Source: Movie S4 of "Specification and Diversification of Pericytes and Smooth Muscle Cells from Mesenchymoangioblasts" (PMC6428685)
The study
The authors differentiate human pluripotent stem cells in culture, through colonies of mesenchymal precursors, into several kinds of mesenchymal and vessel-wall cells, and compare their markers, gene expression and functional properties.

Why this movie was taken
It is part of a test of contractile properties, in which individual cells are followed by time-lapse imaging after adding carbachol (1 µM in the matching figure), a drug used to provoke contraction. Three panels side by side, labelled in red: MSCs (mesenchymal stem/stromal cells, left), imPCs (immature pericytes, middle) and imSMCs (immature smooth muscle cells, right). Cells are green; the source of the green signal is not stated for this movie (the authors use an EGFP-expressing stem cell line in other assays). The matching still images were taken on a Nikon A1R confocal system. The printed clock runs from 0 to 14 min over 16 frames, so roughly 1 min apart. Each panel has a scale bar; its length is not printed (50 µm in the matching figure).

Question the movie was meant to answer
Do cells of each type change in shape or area after carbachol, and how do the three types compare?

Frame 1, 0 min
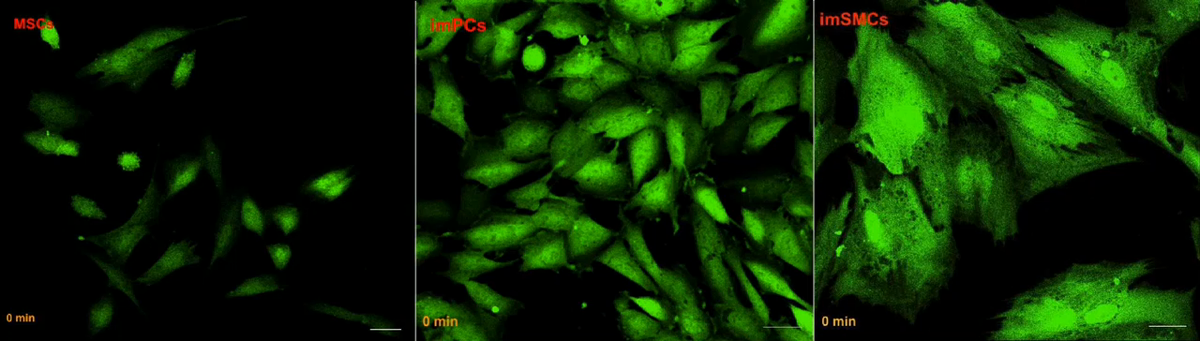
These three cultures, all derived from human pluripotent stem cells, test how much contractile machinery each mesenchymal type has built. Carbachol mimics acetylcholine. In mature smooth muscle it acts through muscarinic receptors, mainly M3 and Gq, to release stored calcium; calmodulin then activates myosin light-chain kinase, while RhoA–ROCK signalling restrains the phosphatase. Myosin pulls on actin anchored at focal adhesions, so a cultured cell shortens or loses area only if tension overcomes its grip on the substrate. A response therefore needs receptor, calcium coupling, actomyosin and yielding adhesions together.

At 0 min most cells are still spread and attached, giving the baseline outlines. MSCs are sparse, mostly slim spindles with a few compact, rounded cells. Immature pericytes are crowded; the close-up shows plump spindle and polygonal bodies overlapping thin neighbours and sending out fine processes, so neighbours may restrain or mask shortening. Immature smooth muscle cells are broad and flat, with serrated margins that probably mark separate adhesion sites already under resting tension. They look much the largest, if the scale bars are equal.

The signal fills the cell bodies, probably as cytosolic EGFP, so it reports shape rather than calcium or myosin activity. Cells already rounded cannot be counted as responders.

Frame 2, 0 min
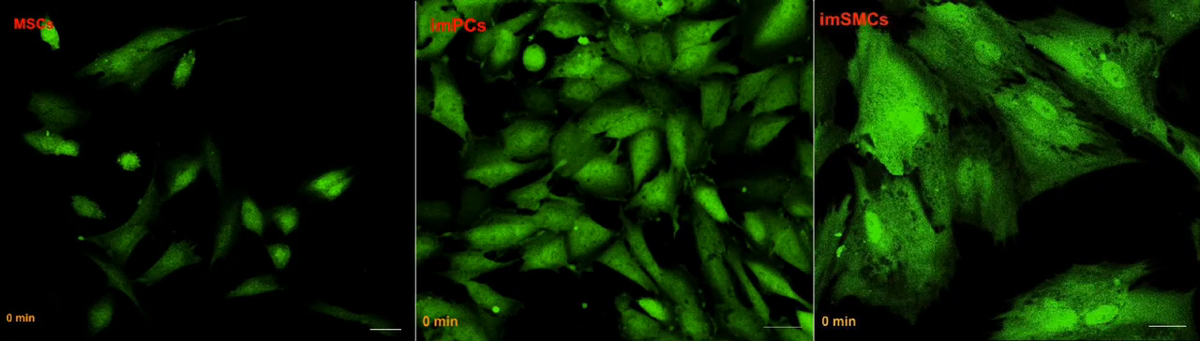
None of the three cell types has contracted yet. MSC spindles, crowded immature pericytes and broad immature smooth muscle cells all keep their outlines and contacts, which fits a clock still reading 0 min. The pericytes and smooth muscle cells dim slightly without their margins moving, so this is probably bleaching or a focus shift rather than a response.

The close-up shows immature smooth muscle cells holding a steady balance of forces. One cell's free edge stays a smooth inward arc between its attached corners, and its toothed margin keeps the same notches. In other adherent cells, such arcs form where cortical actomyosin pulls between fixed adhesions, so these cells probably carry resting tension that their adhesions still match.

The signal also fills the nuclei, leaving dark spots that are probably nucleoli. That fits freely diffusing EGFP better than the strictly cytosolic label suggested earlier, and it still reports shape rather than calcium.

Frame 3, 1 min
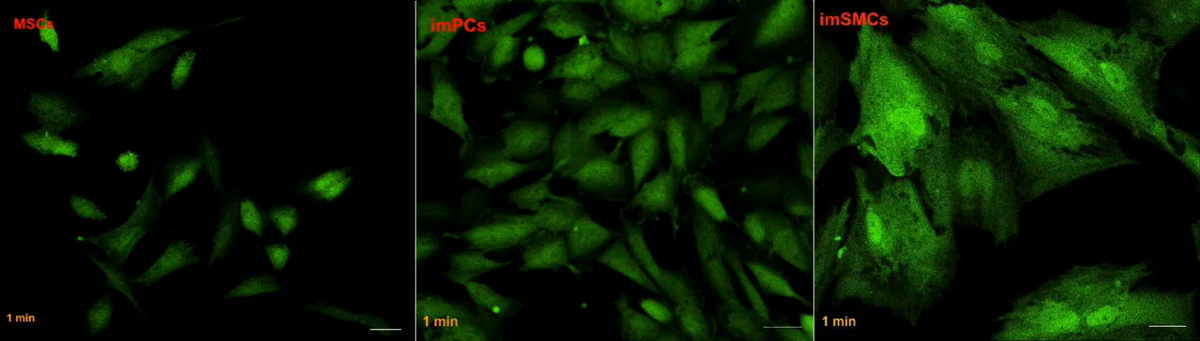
After the first minute, no cell type has shortened as a whole layer, but two cells begin to draw in. In the immature smooth muscle culture, a dim cell lying beside the lower cell of the bright pair pulls its lobed edge back by about 5 µm, if the bar is 50 µm, so the dark gap at its tip grows. The other smooth muscle cells keep their toothed margins and inward-curved free edges, so their adhesions still balance the resting tension.

Among the immature pericytes, a spindle at the sparse margin of the layer starts to lose the length of its tapered tail. The crowded plump spindles keep their length and width. One fine process between two pericytes looks shorter, but the layer has dimmed by about a third and small dark spots have blurred, so a focal shift, probably with some bleaching, could explain that change as well as retraction. Outlines traced by fixed brightness would then shrink falsely.

MSC spindles hold their tips. In mature smooth muscle, muscarinic calcium release takes seconds, and visible shortening of attached cells can follow over minutes. Any rise in myosin activity is invisible here, so the quiet cells cannot separate missing receptor coupling from weak force or firm adhesion.

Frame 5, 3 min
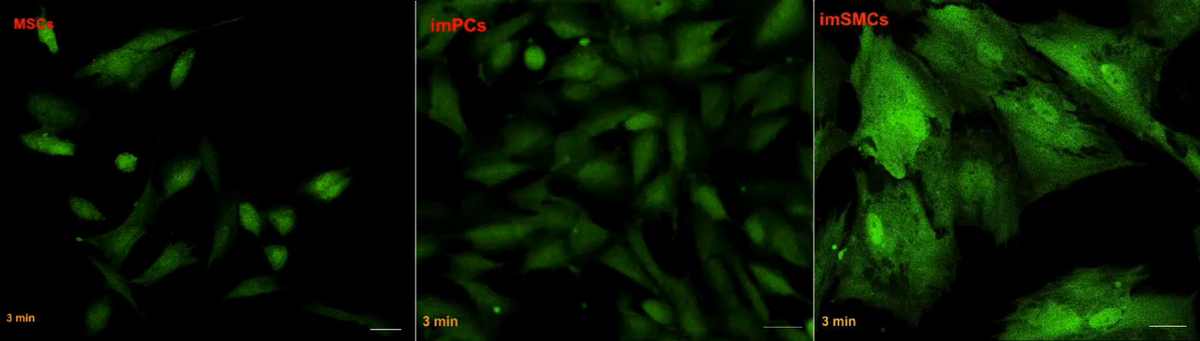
The first clear retraction comes from one immature smooth muscle cell, the dim neighbour beside the lower cell of the bright pair. Between 1 and 3 min its lobed edge withdraws by about 15 µm, if the bar is 50 µm, and leaves a single thin spike pointing to where the lobe had been. Such a spike is probably a retraction fibre, a strand of membrane still held by an adhesion after the sheet behind it has pulled back. Most other smooth muscle cells keep their main attachments and free arcs.

One immature pericyte at the sparse margin of the layer also shortens. By 3 min its body has lost roughly 30% of its starting length and become slightly thicker, while its tail thins to a thread. A crowded teardrop-shaped neighbour dims just as much without getting shorter, so fading alone does not explain this, although lost focus on the thin tail could exaggerate it.

A second pericyte is less certain: its broad body resolves into a bright oval and a thin dim arm as the gap beneath it widens. That may be retraction, but the oval could be an overlapping cell left in focus as thin margins drop out. The fine process in that gap has almost vanished. MSC spindles hold their tips. Local, uneven responses fit cells that differ in adhesion or drug coupling.

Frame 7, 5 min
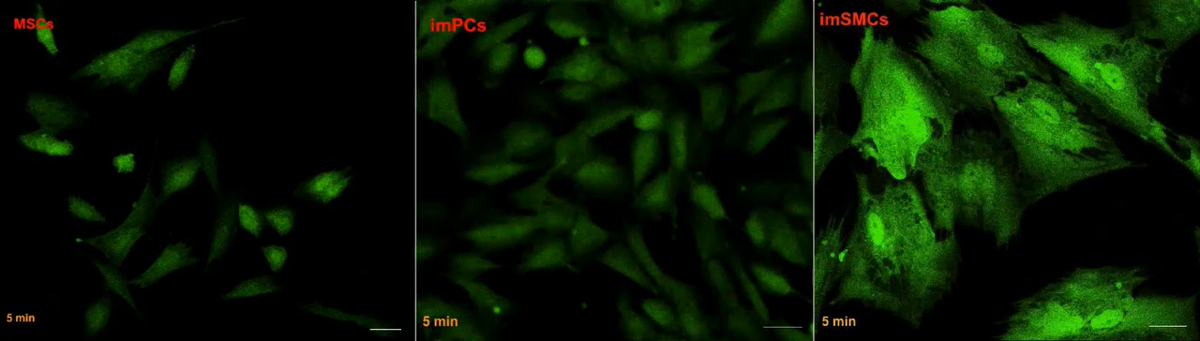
Immature smooth muscle retraction spreads from one cell to another. The dim cell beside the bright pair keeps withdrawing, at least as fast as before, and now trails several fine fibres across the ground it has left. In the cell nearest the upper corner, the hole in its tapering tail widens until only thin strands cross one side of it. Both patterns fit a tensed sheet peeling off weak adhesions while a few points still grip. Dark openings beside that cell's nucleus also become more numerous; thinning cytoplasm or vacuoles coming into focus could look the same.

The smooth muscle cells brighten throughout, nuclei included, while most corners and free arcs stay put. Thickening would concentrate EGFP signal, yet such an even gain fits a focal shift better and cannot be counted as contraction.

One spread MSC also starts to yield: a slender spindle next to a branched neighbour draws in one of its two arms and becomes nearly a tenth shorter in two minutes. The other spread MSCs keep their tips.

The shortened pericyte at the layer's margin stays short, with its tail now a thread. The uncertain pericyte keeps its thin arm while its bright oval end becomes slightly more compact, so retraction there remains possible but unproven.

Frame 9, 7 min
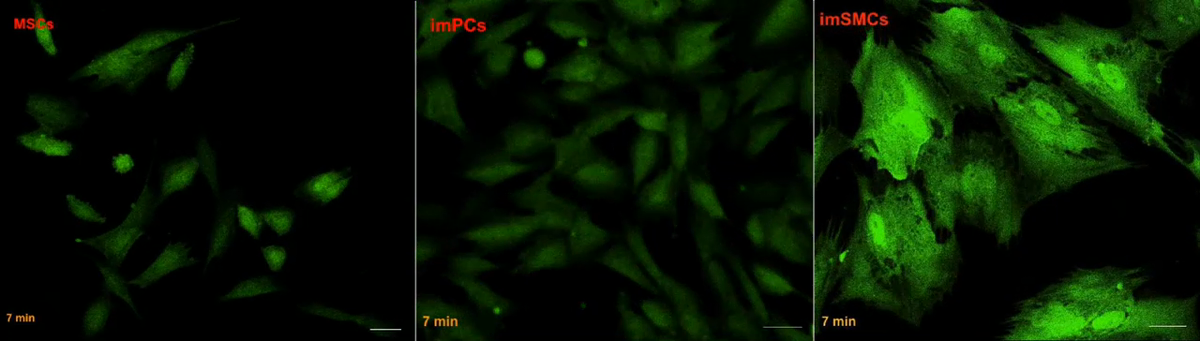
Immature smooth muscle cells now also lose cover at their shared borders, adding to the two retractions already under way. In the close-up, the ragged gap above the central cell lengthens stepwise toward the long cleft beside its neighbour, and that cleft also widens. The central nucleus, free arc and main corner barely move, so this is not simple drift. The hole in the upper-corner cell's tail grows by about 10 µm, if the bar is 50 µm, and is bridged by separate thin strands. The dim cell beside the bright pair has drawn back further behind several long fibres. Thin lamellae are probably withdrawing between firmer adhesions as actomyosin pulls. Fibres left over cleared ground are hard to explain by focus alone, but without an untreated control the change cannot be pinned on carbachol.

The uncertain immature pericyte argues against progressive contraction: its bright end lengthens slightly along the arm instead of compacting further. The shortened pericyte at the layer's margin holds its new length. Most other cells in that layer keep their axes while fading.

One MSC spindle continues to lose its arm, slowly, while its opposite tip stays in place; the remaining spread MSCs hold their ends. Two compact neighbouring MSCs now touch, as one spreads toward the other. MSC shape is therefore not fixed, but the changes are small and go in both directions.

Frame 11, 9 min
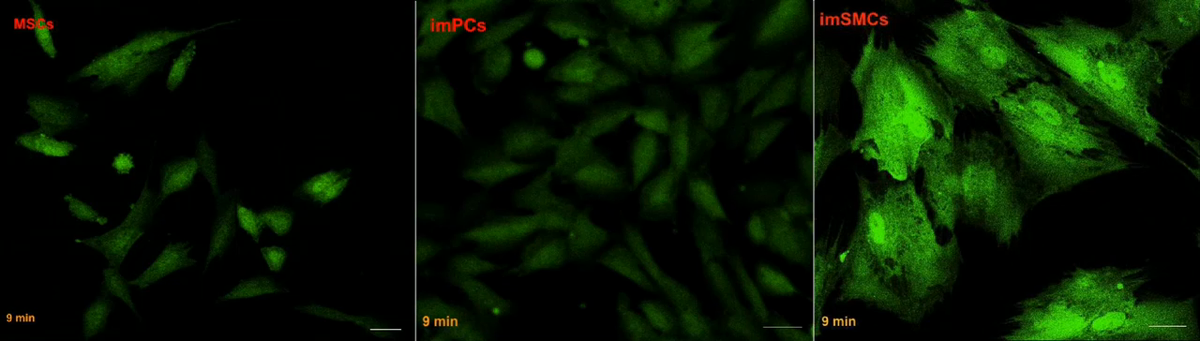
The tapering tail of the upper-corner immature smooth muscle cell gives way. The hole that divided it now opens to its whole width and becomes roughly half again as long or more, so the cell body ends in a blunt edge joined to the distal piece only by thin strands. These are probably retraction fibres, left where a sheet pulls back from adhesions that still grip, and they now carry what tension remains.

Other smooth muscle borders also give ground while the main footprints hold. The upper cell's flank ends in finer, more distinct spikes, the hole above the central cell deepens slightly, and a narrow slit opens beside the bright cell's lower tongue. That tongue does not move, so its attachment is still holding. Some contrast near the nuclei changes, so a slightly different focal plane could sharpen the smallest gaps, but not remove the tail.

The yielding MSC spindle finishes drawing in its arm: it ends blunt, and is about a fifth shorter and somewhat wider than at the start. That looks like true retraction, either tension-driven or the ordinary tail withdrawal of a migrating cell. A slim MSC becomes longer and thinner and grows a small lobed swelling at one end, probably blebbing rather than contraction. Most other spread MSCs hold their tips.

Immature pericytes mostly keep their long axes and neighbours. Carbachol's role remains unproven.

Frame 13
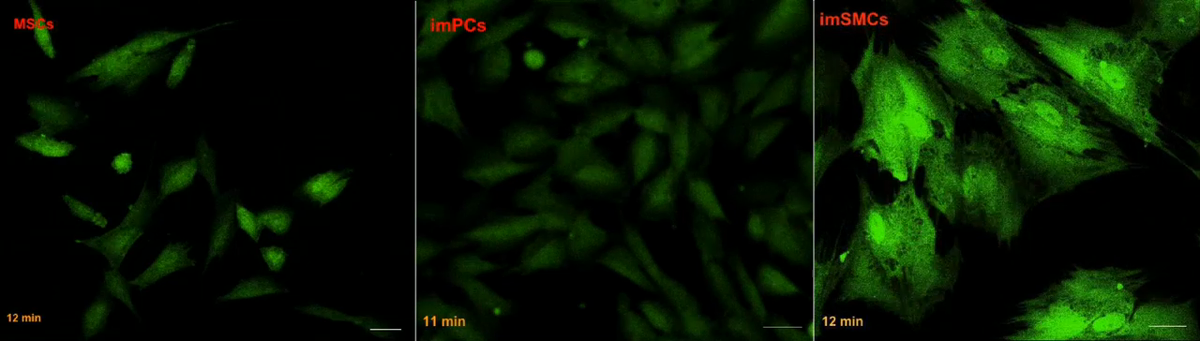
The bright immature smooth muscle cell and the cell below it begin to separate in a burst: little changes at their border in the first minute, then thin margins give way over the next two. In the close-up, the notch between them becomes a deep, rounded bay. The narrow cleft beside the lower cell opens into the surrounding space as the thin sheets enclosing its end withdraw. The bright tongue narrows but keeps its tip, and the lower nucleus stays put, so tension is probably peeling weak adhesions while firmer ones hold. Losing one adhesion would load its neighbours, which could explain the abruptness. Gaps this large make focus alone unlikely, though carbachol's role remains unproven without a control.

The tail of the upper-corner cell stays stretched into strands. The frayed edge of the large cell at the bottom of the field recedes by several micrometres, so retraction is not limited to the separating pair.

Spread MSCs keep their ends, and the spindle that lost an arm does not shorten further. One already rounded cell loses its scalloped outline, perhaps as blebs subside, and the slim cell stretches a little more behind its lobed tip. Immature pericytes mostly keep their axes and contacts, but their clock reads 11 min against 12 for the others, so the comparison is not strictly simultaneous.

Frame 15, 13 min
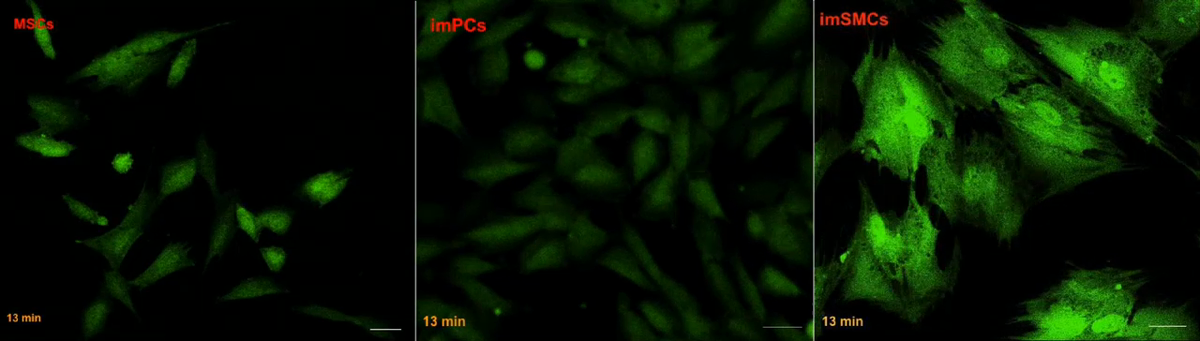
One immature smooth muscle cell is now pulling away from its neighbour, and the rest of its outline mostly holds. In the close-up, the lower cell's upper sheet, which joined it to the bright tongue, quickly recedes toward its nucleus. It leaves a pointed horn on one side and a thin strand to the upper cell on the other, then changes more slowly. The tongue loses its blunt, bright tip, so the anchor I described as holding has at least partly given way.

The nucleus barely moves while nearby cytoplasm brightens. This fits recoil of a tensed sheet, with material gathering behind it and the strand bearing load on its remaining attachments. Actomyosin probably supplies the tension, but adhesion failure alone could release it. The footprint loss is one-sided rather than whole-cell shortening, and other smooth muscle cells largely keep their margins.

Immature pericytes keep their long axes, and spread MSCs keep their tips. One slim MSC's lobed end becomes a rounder bead, possibly a bleb. The cell types differ visibly, but carbachol's role remains unproven.

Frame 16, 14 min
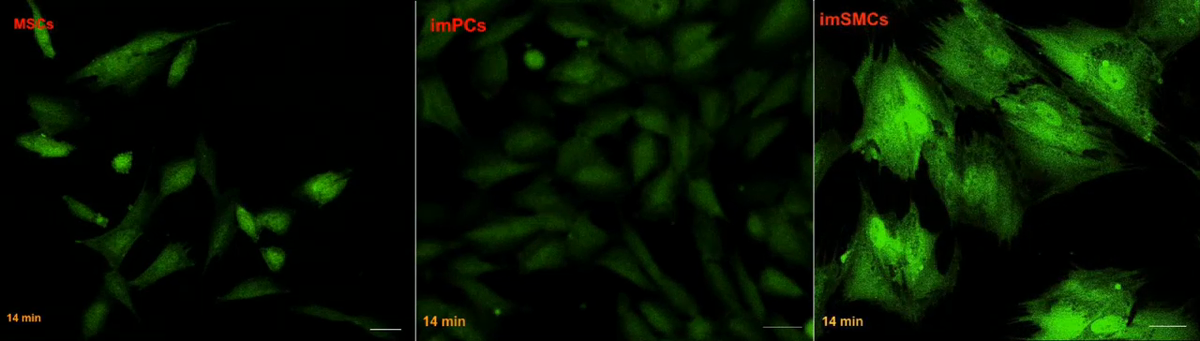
The lower immature smooth muscle cell has now almost lost its link to the bright upper cell. The bridge of cytoplasm between them draws out within a minute to a faint thread, its lower half recoiling into a pointed tip while the tongue above shortens to a blunt edge. On the far side of the bridge, two separate clefts become one as the thin sheet between them withdraws, so only the thread divides the bay from the wide new gap. Both nuclei stay put and cytoplasm gathers beside the lower one, so this is recoil of a tensed margin rather than a shift of the whole cell. The slowing I noted earlier was only a pause. The thread is probably a retraction fibre or stretched membrane tether.

Other smooth muscle cells also end with reduced footprints: the upper-corner cell's tail is down to one continuous strand beside broken stumps, and the large lower cell's frayed edge keeps receding.

Spread MSCs hold their tips over this last minute, including the spindle that had earlier drawn in an arm; one already rounded MSC becomes slimmer. Immature pericytes mostly keep their axes, and the one that shortened early has not returned to its first length. Retraction is thus strongest and most widespread among immature smooth muscle cells, with isolated examples in the other two. That fits strong actomyosin tension, but without an untreated control it does not show that carbachol raised it.

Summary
The three mesenchymal cell types balance actomyosin tension against adhesion to the substrate and to neighbours. Carbachol should raise myosin activity through muscarinic receptors and calcium, but the probable EGFP signal reports only shape. Immature smooth muscle cells gave way first and most. From the first minutes one dim cell withdrew its lobed edge, leaving retraction fibres by 3–5 min. An upper cell's tail was torn down to thin strands by 9 min. Shared borders opened by 7 min, and after about 10 min the bright cell and the one below separated abruptly, until at 14 min only a faint thread joined them while both nuclei stayed put. The large lower cell's frayed edge also receded, mostly after 9 min. Tension probably peeled weak adhesions while stronger ones held. Most spread MSCs kept their attachments, but one spindle drew in an arm between about 3 and 9 min and became about a fifth shorter and thicker. A slim MSC instead lengthened and blebbed. Most immature pericytes kept their axes and contacts while dimming heavily, but one at the layer's margin became roughly 30% shorter within 3 min.

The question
The movie answers partly. Immature smooth muscle cells change most: their covered area falls by about a sixth to a fifth over 14 min, more than half of it after 7 min, by edges withdrawing rather than cells rounding up. MSC coverage does not fall, and one spindle shortens clearly. Immature pericytes show one convincing early shortening and several doubtful ones; dimming, blur and crowding prevent a reliable total for that layer. The ranking for visible change is therefore smooth muscle cells first, with isolated responders in the other two. Without vehicle controls, carbachol's role remains unproven. Other work shows why this matters: control-treated stem-cell-derived smooth muscle cells fluctuate in area around zero [PMC6449838], and in a pericyte impedance assay a small early drop occurs even under control conditions [PMC10910734].

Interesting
First, the smooth muscle cells retract on different schedules: one from the first minutes, another's tail by 9 min, a pair only after about 10 min. Since muscarinic calcium signals usually rise within seconds, the spread may reflect unequal receptor coupling, slow RhoA–ROCK tension or cumulative adhesion failure. I am sure of the timing, unsure of the cause. Calcium imaging, traction force microscopy and atropine, ROCK-inhibitor and vehicle controls would test it.

Second, retracting edges stay linked by fibres, and the separating pair by a bridge that thins to a thread. These may be retraction fibres on surviving adhesions, a cell–cell junction or membrane tethers; the breaking of one strand on the upper cell's tail at about 13 min suggests they bear load. I am fairly confident of the strands, not their identity. Labelling cadherin, paxillin and membrane, then cutting by laser, would distinguish these.

Third, one MSC and one pericyte shorten while most cells around them do not. They could be drug responders or migrating cells withdrawing a tail. My confidence in the shape changes is good, in the cause low; filming the same cells before and after the drug, with z-stacks to remove focus error, would help.

